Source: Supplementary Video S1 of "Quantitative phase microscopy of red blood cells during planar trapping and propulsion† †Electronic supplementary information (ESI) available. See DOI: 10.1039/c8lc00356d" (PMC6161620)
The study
The authors combine optical waveguide trapping with quantitative phase microscopy to examine isolated human red blood cells from healthy volunteers, in isotonic sucrose solution on a chip. Infrared laser light (1070 nm) guided in the chip creates a thin evanescent field at its surface that exerts small forces on cells.

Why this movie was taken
It is the raw interferometric recording from which phase maps are later computed. Label-free, single panel, greyscale, lit by a 632 nm He-Ne laser in reflection (60x, 0.7 NA). The fine diagonal stripes are interference fringes, not structures; cells distort them. The waveguide (3 µm wide, 20 nm high rib) runs horizontally but is not marked. The trapping laser is off for about the first 14 s, then on until about 40 s. Camera rate was 30 frames per second; the file's 121 frames suggest about 0.33 s per frame (inferred). No clock or scale bar; red blood cells are typically about 7–8 µm across.

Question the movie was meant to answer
How do the position and appearance of red blood cells on or near the waveguide compare with the trapping laser off and on?

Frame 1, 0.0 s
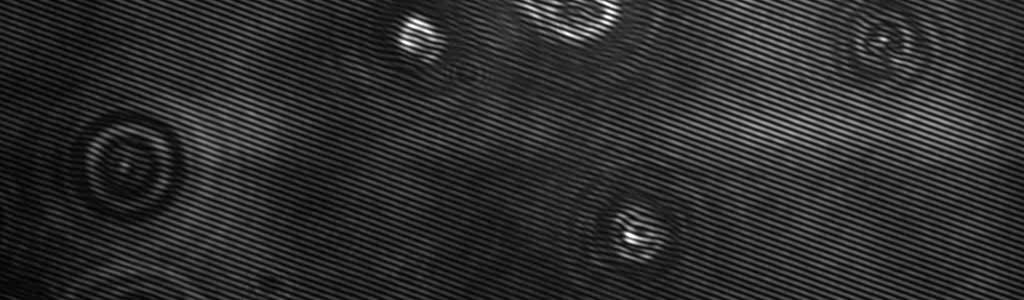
These are human red blood cells, each essentially a bag of concentrated haemoglobin without a nucleus, enclosed by a lipid bilayer tethered to an elastic spectrin-actin skeleton. That skeleton lets the cell bend and recover its shape, while water and ion balance sets its volume. Isotonic sucrose should limit osmotic swelling, but its low ionic strength can alter red cell shape in other work, so a biconcave disc cannot be assumed. Haemoglobin gives the cytoplasm a higher refractive index than the medium, so the cells delay light, and in the near-infrared evanescent field they should be drawn down toward the waveguide and probably pushed along it. The experiment tests whether that small force captures cells and changes their position or appearance.

For now the trapping laser is off and the cells lie scattered, with no lining up along a common horizontal track. The close-up shows fringes brightened and shifted across one cell, as expected when its haemoglobin retards and focuses the light. Two cells look compact and bright, while others are wrapped in concentric diffraction rings, probably because they sit at different heights, though shape or tilt could contribute. A single frame cannot show whether any are drifting or already adhering to the chip.

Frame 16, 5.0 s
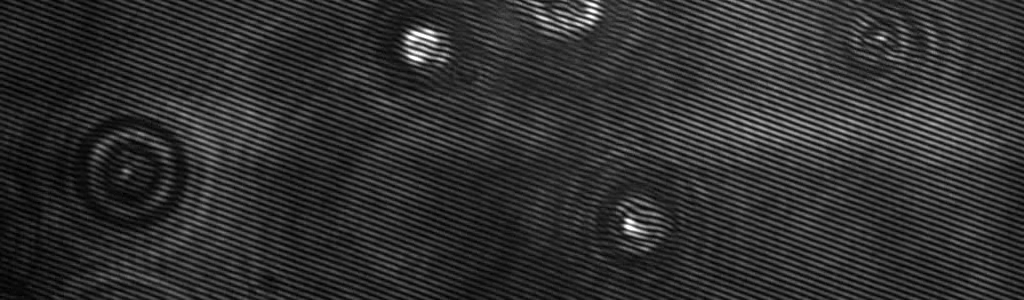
With the trapping laser off, the red cells are probably moving mainly by thermal motion. Each shifts by only a fraction of its own diameter over these five seconds, in no shared direction. The upper compact cell wanders toward the middle of the field, hops partly back and then returns, while the lower compact cell and the left ringed cell shift in opposite directions. A common flow would carry neighbours together, and trapping would draw them toward one line; neither pattern appears. The small, reversing steps suit Brownian motion of cells this size near a surface, though weak local currents could contribute. The moving cells are evidently not firmly stuck to the chip.

The compact cells also change their internal brightness: the upper one becomes brighter, and light concentrates on one side of the lower one. Slight tilting or changes in height probably alter how their haemoglobin focuses the light, although illumination flicker adds to this. No true shape change can be established.

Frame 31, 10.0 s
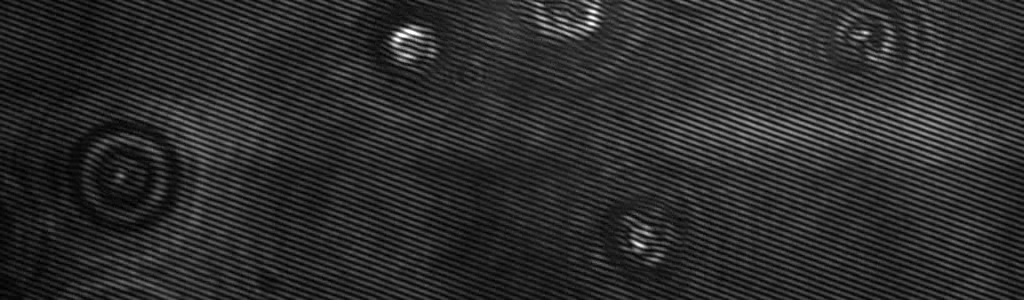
With trapping still off, the red cells keep wandering independently, probably driven by thermal collisions with perhaps a little slow fluid drift. The upper compact cell and the ringed cell on the far right each end about a third of a compact cell's width further left, with most of that movement after about 7 s. The cell at the upper edge, between them, barely moves, which argues against one uniform current, though it could be touching or weakly adhering to the chip. The lower compact cell wavers sideways while moving further from the upper cells, so they are still not gathering on a shared line.

The lower cell also loses much of its bright focused patch by 9.3 s, and the upper cell's light becomes concentrated along one side. These changes outlast the frame-to-frame flicker, so the haemoglobin-filled cells are probably tilting or changing height and focusing the light differently. Deformation cannot be excluded, but the trap is not needed to produce such changes.

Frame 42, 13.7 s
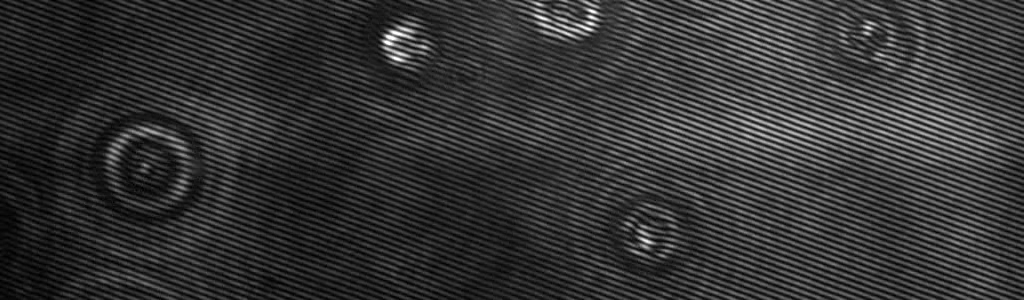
The left ringed red cell switches from wandering to a directed run, probably because the guided light has just come on. Until about 12.3 s it drifts slightly away from the middle of the field. It then reverses and accelerates along the expected waveguide direction. By 13.7 s it has moved about a third of a compact cell's width forward, most of it in the last 0.7 s, and nearly as far sideways toward the middle. Its neighbours make only small, unshared steps, which argues against a general current. Selective pulling and pushing would fit a cell nearest the guide, because an evanescent field typically fades within a few hundred nanometres.

The background light pattern, steady until 12.3 s, also begins to shift between about 12.3 and 13 s, even far from this cell. Guided power slightly warming the chip could do that, so the laser probably came on at about 12.7 s, a little before the nominal 14 s.

The same cell's outer ring starts to brighten against its surroundings at that moment, so its height or tilt is probably changing as it is drawn in. The lower cell's patch also becomes more ring-like without a comparable run, so optical appearance alone does not indicate trapping.

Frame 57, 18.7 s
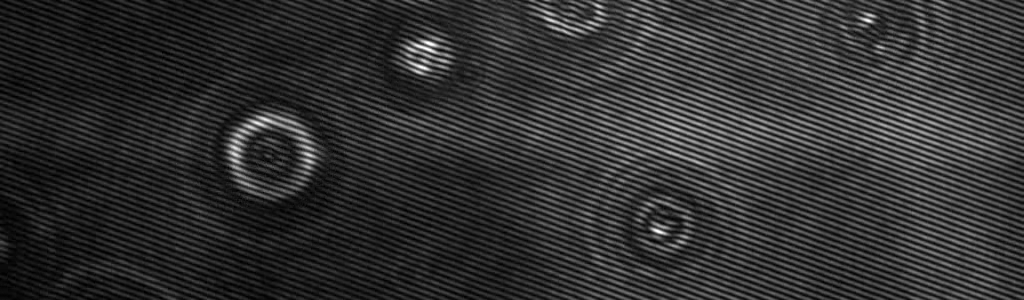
The left ringed red cell is now almost certainly captured and propelled by the guided light. It first slides sideways toward the middle of the field, mostly by 14.7 s, then holds that line while travelling along the guide direction at a nearly constant speed, covering well over its own ring's diameter. This is what gradient force (pulling it onto the strip) plus radiation pressure (pushing it forward) should produce, with steady speed meaning that push balances viscous drag. Such a sustained, straight run makes a Brownian excursion very unlikely.

Two neighbours also creep the same way, though far more slowly: the upper compact cell by about half its width and the lower cell by about a third. A weak drift, perhaps from slight warming of the chip, could add to jitter here, but it is too slow to explain the run. The upper cell also shifts inward, then partly returns, so it is not captured.

A faint glow at the running cell's leading edge appears at about 14 s and travels with it, possibly infrared light scattered from the guide. Its outer ring, measured against its surroundings, roughly doubles in brightness and its centre does not dim relative to them. The ring also goes from slightly longer across the guide to nearly round. A change in height or tilt would explain both; deformation remains unproven.

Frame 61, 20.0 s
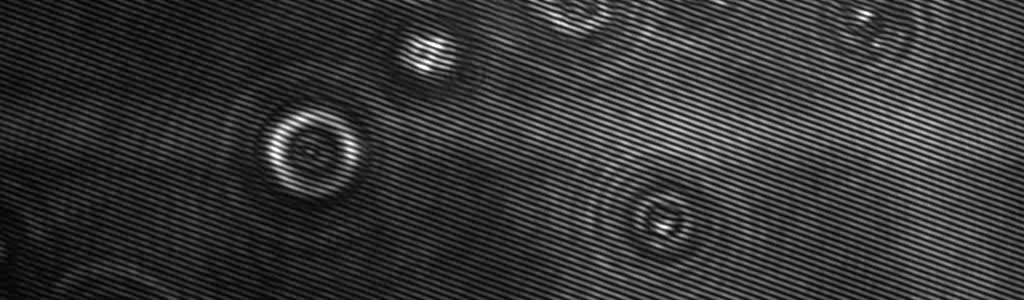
The captured red cell is now pushed faster along the guide. It advances a little under half its ring's diameter in 1.3 s, about a quarter quicker than its pace up to 18.7 s. Since viscous drag balances the push at each moment, either the light pushes harder here or the cell meets less drag. It also edges slightly further toward the middle of the field, so it may be settling closer to the guide's centre, where the field should be stronger. If the ring roughly matches a 7–8 µm cell, its speed is about 2.5 µm/s. Drag at that speed implies a push of only a few tenths of a piconewton, perhaps more if friction with the chip is strong.

The neighbouring cells only jitter. Even the upper compact cell, which the runner is approaching, is not noticeably carried along, so the force remains confined to the guide.

The runner's ring brightens at its trailing side, and a small bright spot appears at its centre, probably from slight changes in height or tilt. The ring keeps nearly the same width, giving no sign of stretching, but it is a diffraction feature, not the membrane itself, so small deformations could be missed.

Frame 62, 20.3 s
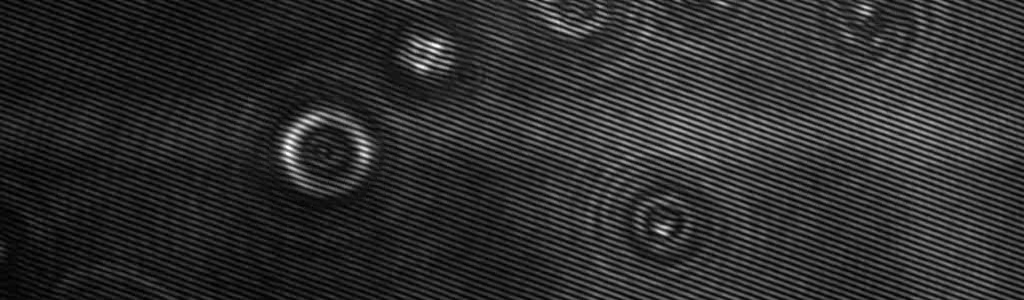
The captured red cell is still being driven along the guide. At this scale viscous drag stops a cell within microseconds once a force ends, so it cannot coast, and each new step means light is pushing it at that moment. In this third of a second it advances about one-seventh of its ring's diameter with almost no sideways shift, several times what thermal jitter would probably produce. The step is slightly longer than the recent average, roughly 3 µm/s under the same size assumption, but one step cannot separate real acceleration from jitter.

The ring's trailing and leading sides advance equally, so the optical outline again shows no stretching. Its small central spot fades, so the feature noted at 20.0 s was probably brief flicker or a slight tilt rather than a lasting change in the cell. The neighbouring cells barely move, and the upper compact cell shows no sign of being dragged along as the runner draws nearer.

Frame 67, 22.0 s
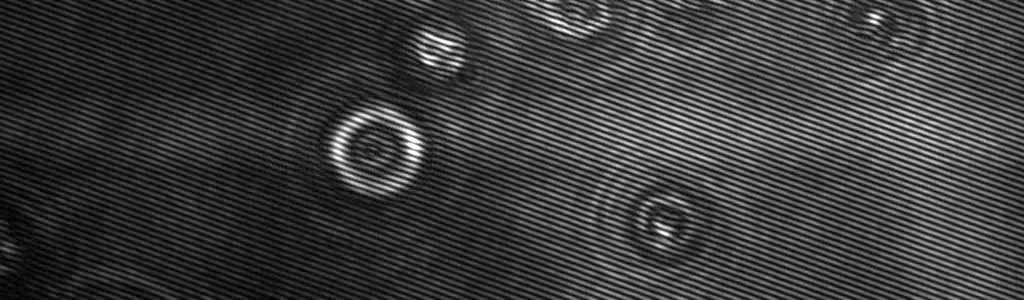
The captured red cell runs quickly, then slows while still under optical push. It advances a little over half its ring's diameter in 1.7 s on the same line. The first second goes at nearly 3 µm/s if the ring is cell-sized, and from about 21.3 s the pace drops to about 2 µm/s. The longer step at 20.3 s therefore belonged to a faster stretch that began at about 18.7 s. Such a stretch suggests a patch of the guide with stronger light or less friction, rather than jitter, because it lasts for eight successive steps.

The upper compact cell now shifts about a quarter of its own width forward and slightly away from the guide as the runner closes in. Fluid pushed aside by the runner could do this. However, the far-right cell and the one entering at the left edge also creep forward while the lower cell barely moves, so a weak, uneven drift or chance jitter is equally plausible. None of them approaches the runner's pace or line, so none appears trapped.

The runner's ring brightens, most on its leading side, but much of this is brighter illumination, since it changes little against its surroundings. Its width stays nearly constant, so stretching remains undetected.

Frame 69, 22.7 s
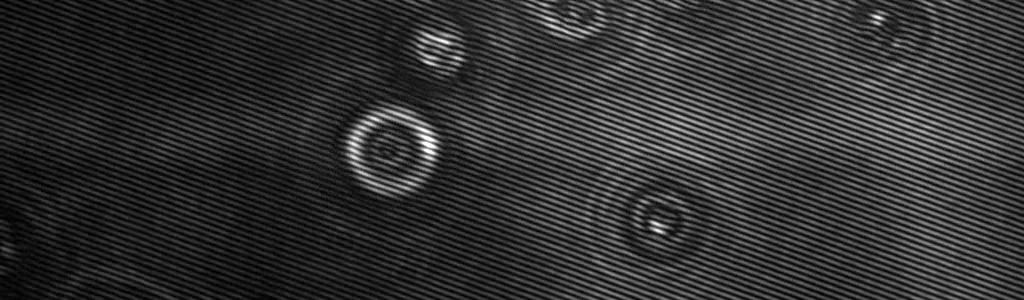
The captured red cell is still being pushed along the guide at the slower pace it took up at about 21.3 s. It advances about one-sixth of its ring's diameter in 0.7 s, in two similar steps with almost no sideways shift, or roughly 2 µm/s if the ring is cell-sized. That matches its pace before 18.7 s, so the cell seems to have left a faster stretch rather than met an obstacle, although two steps cannot exclude jitter.

The upper compact cell stays put although the runner is now closer, which weakens the idea that displaced fluid was pushing it at 22.0 s. The lower cell edges backward while the far-right cell edges slightly forward, so independent jitter explains these cells better than a shared drift. None has been captured.

The runner's ring keeps its width, with its leading side remaining brighter than its trailing side. A slight persistent tilt is plausible, but uneven illumination could also produce this, and no deformation is evident.

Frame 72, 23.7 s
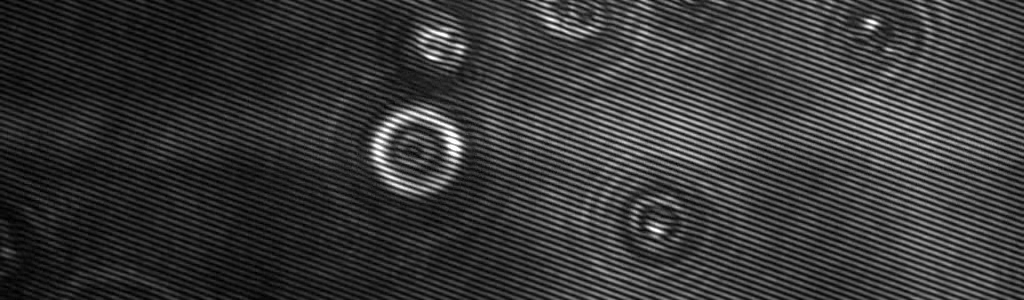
The captured red cell is still driven along the guide, and its pace has settled back to that of its first seconds of travel. It covers about a quarter of its ring's diameter in this second, again near 2 µm/s if the ring is cell-sized. Its middle step is shorter than the other two, probably jitter. The pace has now held for over 2 s and matches that between 14 and 18.7 s, so the faster stretch in between was the exception. Locally stronger guided light or less friction there would explain it; extra drag beside the upper compact cell is not needed.

That neighbour edges slightly away from the guide, about a tenth of its width, as the runner comes nearly alongside. Displaced fluid could nudge it, but so could jitter; the far-right cell slips backward by a similar distance.

The runner's trailing side brightens, making its ring more even, so the earlier asymmetry need not mean a persistent tilt. The nearly unchanged ring width gives no sign of stretching.

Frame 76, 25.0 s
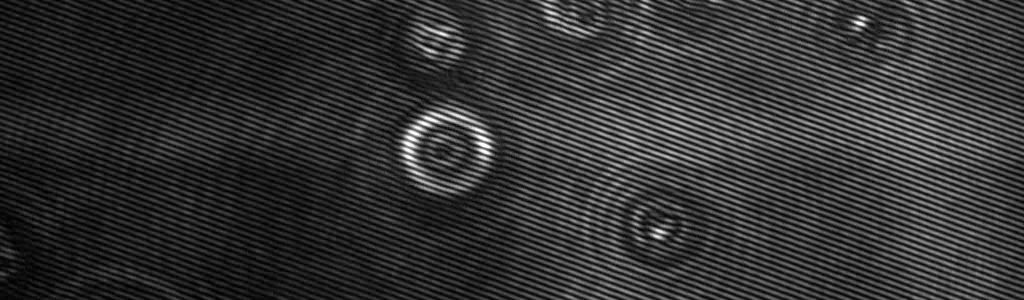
The captured red cell passes alongside the upper compact cell without losing hold of the guide. It advances about a third of its ring's diameter in 1.3 s, in fairly even steps and with almost no sideways shift, again near 2 µm/s if the ring is cell-sized. This pace has now lasted nearly 4 s. It does not dip as the two cells draw level, so the neighbour adds no detectable drag.

The compact cell is not carried along; it edges slightly backward and away from the guide, well within its usual jitter. The chip surface probably damps the flow the runner creates, and the guide's field evidently does not reach far enough to capture this neighbour. The far-right cell slips backward, against the runner's direction, which further argues against bulk flow driving the run.

The runner's ring and the compact cell both end dimmer. Flickering illumination accounts for part of this, but the runner's ring also loses about a tenth of its brightness against its surroundings, perhaps as its height or tilt changes. The ring's width holds, with no sign of stretching.

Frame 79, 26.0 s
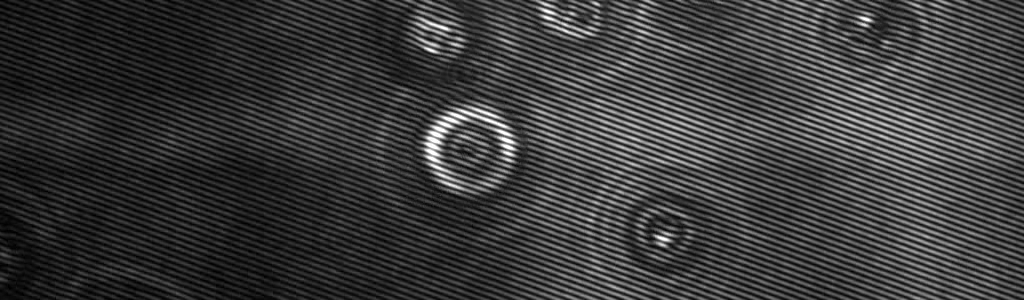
The captured red cell draws slightly ahead of the upper compact cell, still held on the guide. It covers about a quarter of its ring's diameter in this second, in three similar steps with almost no sideways shift, again about 2 µm/s if the ring is cell-sized. It does not speed up on emerging, so its neighbour was probably not holding it back. Differences in guided light or in contact with the chip remain better guesses for its earlier change of speed.

The upper cell moves about a tenth of its width away from the guide, while the lower cell, ahead of the runner, drifts a similar distance away on the opposite side. These opposing steps rule out a single shared current and show no pull toward the guide. Fluid parted by the runner might contribute, but independent jitter is enough.

The runner's ring looks brighter, most on its trailing side, but only because the illumination rises: against its surroundings it keeps fading, as it began to by 25.0 s. A slow change in height or tilt could produce that fade. Its unchanged width shows no stretching.

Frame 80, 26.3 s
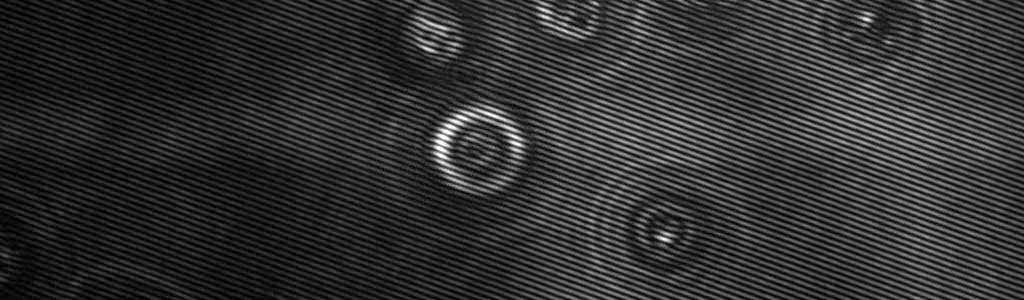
The captured red cell is still being pushed along the guide at its slower, steady pace. It advances about a tenth of its ring's diameter in this third of a second, with no clear sideways shift, or just over 2 µm/s if the ring is cell-sized. Thermal motion should shift a cell this large by only 0.1–0.2 µm over the same time. That is too little to explain the step of about 0.7 µm, but enough to hide any small change in speed, so this interval does not show recovery from the slowing.

The upper compact and lower cells barely move, and the far-right cell stays in place, so capture remains limited to the runner.

The runner's leading and trailing sides advance equally, again giving no sign of stretching. Its ring dims, particularly on the leading side, undoing much of the brightening at 26.0 s. That reversal fits flicker or a brief tilt better than a lasting change in the cell.

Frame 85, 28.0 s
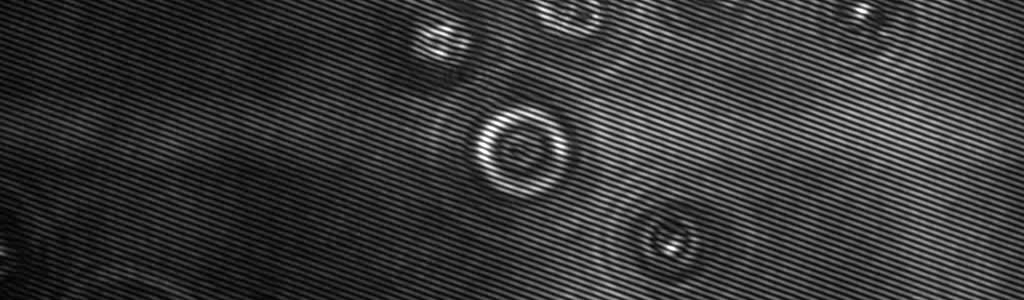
The captured red cell remains held on the guide and is still pushed at the pace it has kept since about 21.3 s. It advances nearly half its ring's diameter in 1.7 s, again about 2 µm/s if the ring is cell-sized, in fairly even steps with almost no sideways shift. Having left the upper compact cell behind without speeding up, it makes neighbour drag an unlikely influence on its pace.

Near a solid surface, a driven particle generally draws fluid in behind it and pushes it out ahead. The upper cell, now behind, moves inward and forward, while the lower cell, still ahead, drifts outward and slightly forward, matching that pattern. However, the lower cell moves mainly outward although it lies mostly ahead of the runner, and the far-right cell slips backward, so jitter or weak local currents probably contribute. The upper cell's small inward step is not capture.

The runner's ring loses about a fifth of its brightness against its surroundings without slowing the cell. A small rise, a tilt or a slow focus shift could do this. Its width changes little, giving no sign of stretching.

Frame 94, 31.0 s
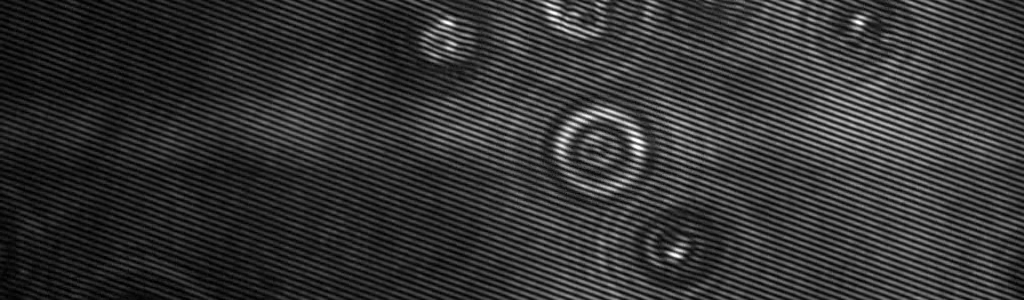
The captured red cell stays under steady optical push and may be regaining some speed. It covers nearly a full ring diameter in these three seconds without leaving its line. The pace is about 2 µm/s until 30 s, then nearer 2.5 µm/s if the ring is cell-sized. The guided light may push harder here, or the cell may rub less on the chip, but one second of faster travel could still be jitter.

The flow pattern suggested at 28.0 s now looks weaker. The lower cell, which the runner is approaching, edges slightly forward and outward, as displaced fluid would predict. However, the far-right cell, also ahead, moves inward by about a fifth of a compact cell's width, and the left-edge cell slips backward out of view. Independent wandering fits better, and none is captured.

The runner's brighter side switches from trailing to leading, probably through slight tilt or uneven illumination. Its ring width holds, so stretching remains undetected.

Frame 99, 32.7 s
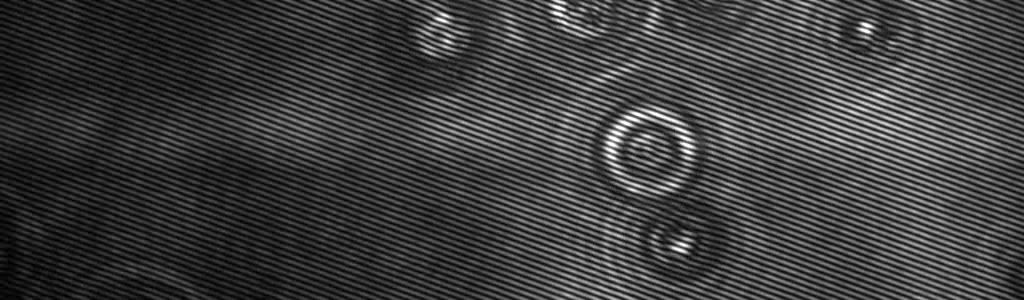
The captured red cell keeps its slightly higher speed, so the recovery suggested at 31.0 s now looks more credible. It advances just over half its ring's diameter in 1.7 s, in nearly equal steps and along the same line, about 2.4 µm/s if the ring is cell-sized. The gain over 2 µm/s is modest, but it has now lasted nearly 3 s. Stronger coupling to the guided light or less friction with the chip could explain it.

The runner closes in beside the lower cell without slowing or being deflected. That neighbour moves about a tenth of its width toward the guide, opposite to its earlier outward drift. This further weakens the idea that displaced fluid drives it, while such a small shift is not evidence of capture. The far-right cell also edges inward, but the upper compact cell moves outward, so independent jitter still fits.

The runner's trailing side brightens again, but its ring stays the same width, with no sign of stretching.

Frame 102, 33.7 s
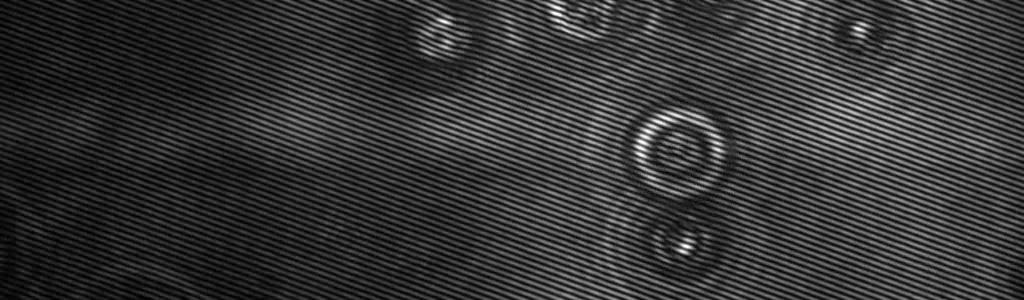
The captured red cell draws almost level with the lower cell and keeps its hold on the guide. It advances about a third of its ring's diameter in this second, in roughly equal steps and with almost no sideways shift, so the pace of about 2.4 µm/s (if the ring is cell-sized) has now lasted nearly 4 s. The partial recovery therefore looks real.

The lower cell's centre lies only about one ring diameter from the runner's, yet it creeps forward by less than a tenth of its own width. A slight drag from the passing runner could do that, but jitter is enough. At that distance most of its body probably lies outside the field of the 3 µm guide, and it may also sit higher, which would explain why it is not captured. The far-right cell slips backward and the upper compact cell stays put, so bulk flow is still not driving the run.

The runner's ring dims, most on its leading side, probably through flicker or slight tilt, and its width gives no sign of stretching.

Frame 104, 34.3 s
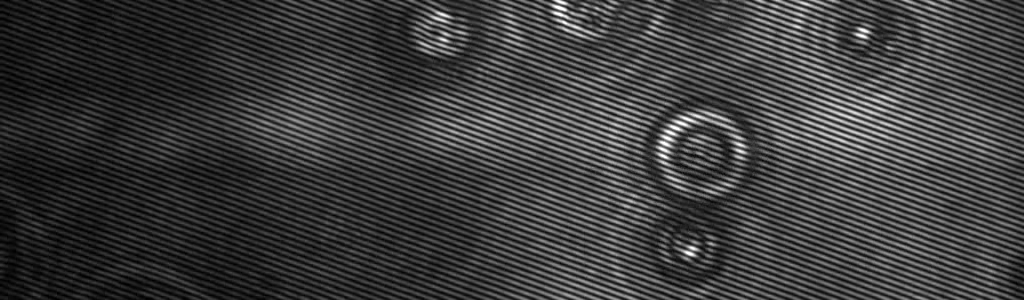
The captured red cell overtakes the lower cell without sticking to it or losing its hold on the guide. It advances about a quarter of its ring's diameter in 0.7 s, in two nearly equal steps with little sideways shift. That is about 2.8 µm/s if the ring is cell-sized, slightly above the recent pace, but jitter could account for the difference.

The lower cell moves outward and slightly forward, by about a tenth of its width, mostly in the first step. Fluid disturbed by the runner might contribute, but jitter is enough; the move away from the guide again argues against capture. The two cells separate freely, as expected if they never touched. Their sialic-acid-rich surfaces also carry negative charge, which low-salt sucrose screens weakly, and the plasma proteins that link red cells into stacks are presumably absent.

The runner's trailing side stays brighter, perhaps through slight tilt, but its unchanged ring width gives no sign of stretching.

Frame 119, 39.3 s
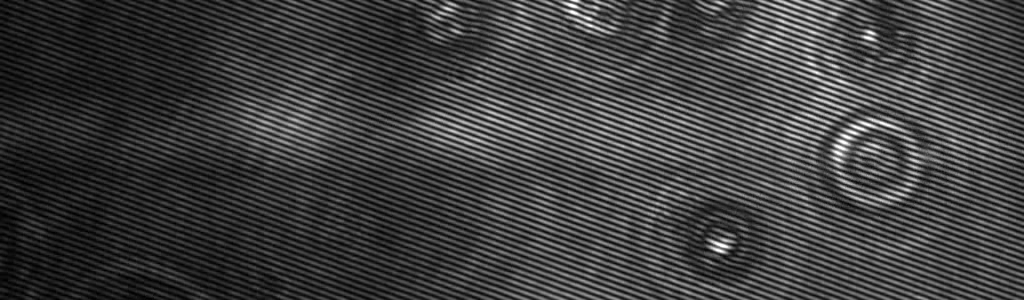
The captured red cell passes beyond the lower cell and speeds up while still under optical push. It covers nearly two ring diameters in 5 s: just over 2 µm/s at first, then about 3 µm/s from roughly 36 s, if the ring is cell-sized. The extra speed holds for about 3 s, so jitter is unlikely. Escaping the neighbour's drag could help, but stronger coupling to the guided light or less friction with the chip is equally plausible. The runner also eases about a tenth of its diameter toward the lower cell's side, mostly after 37 s. The guide's visible edge runs level there, so the cell is more likely sitting off-centre in the trap or changing its tilt.

The lower cell now creeps forward by about half its width and slightly inward, quickening a slower creep seen since about 26 s. Fluid drawn along behind the runner could do this, as could weak forcing at the field's edge, but the upper-edge cell also edges forward, so slow drift may contribute. It is not captured.

The runner's ring fades further against its surroundings while its width shows no stretching. The upper compact cell fades too, so a slow focus or illumination change may contribute.

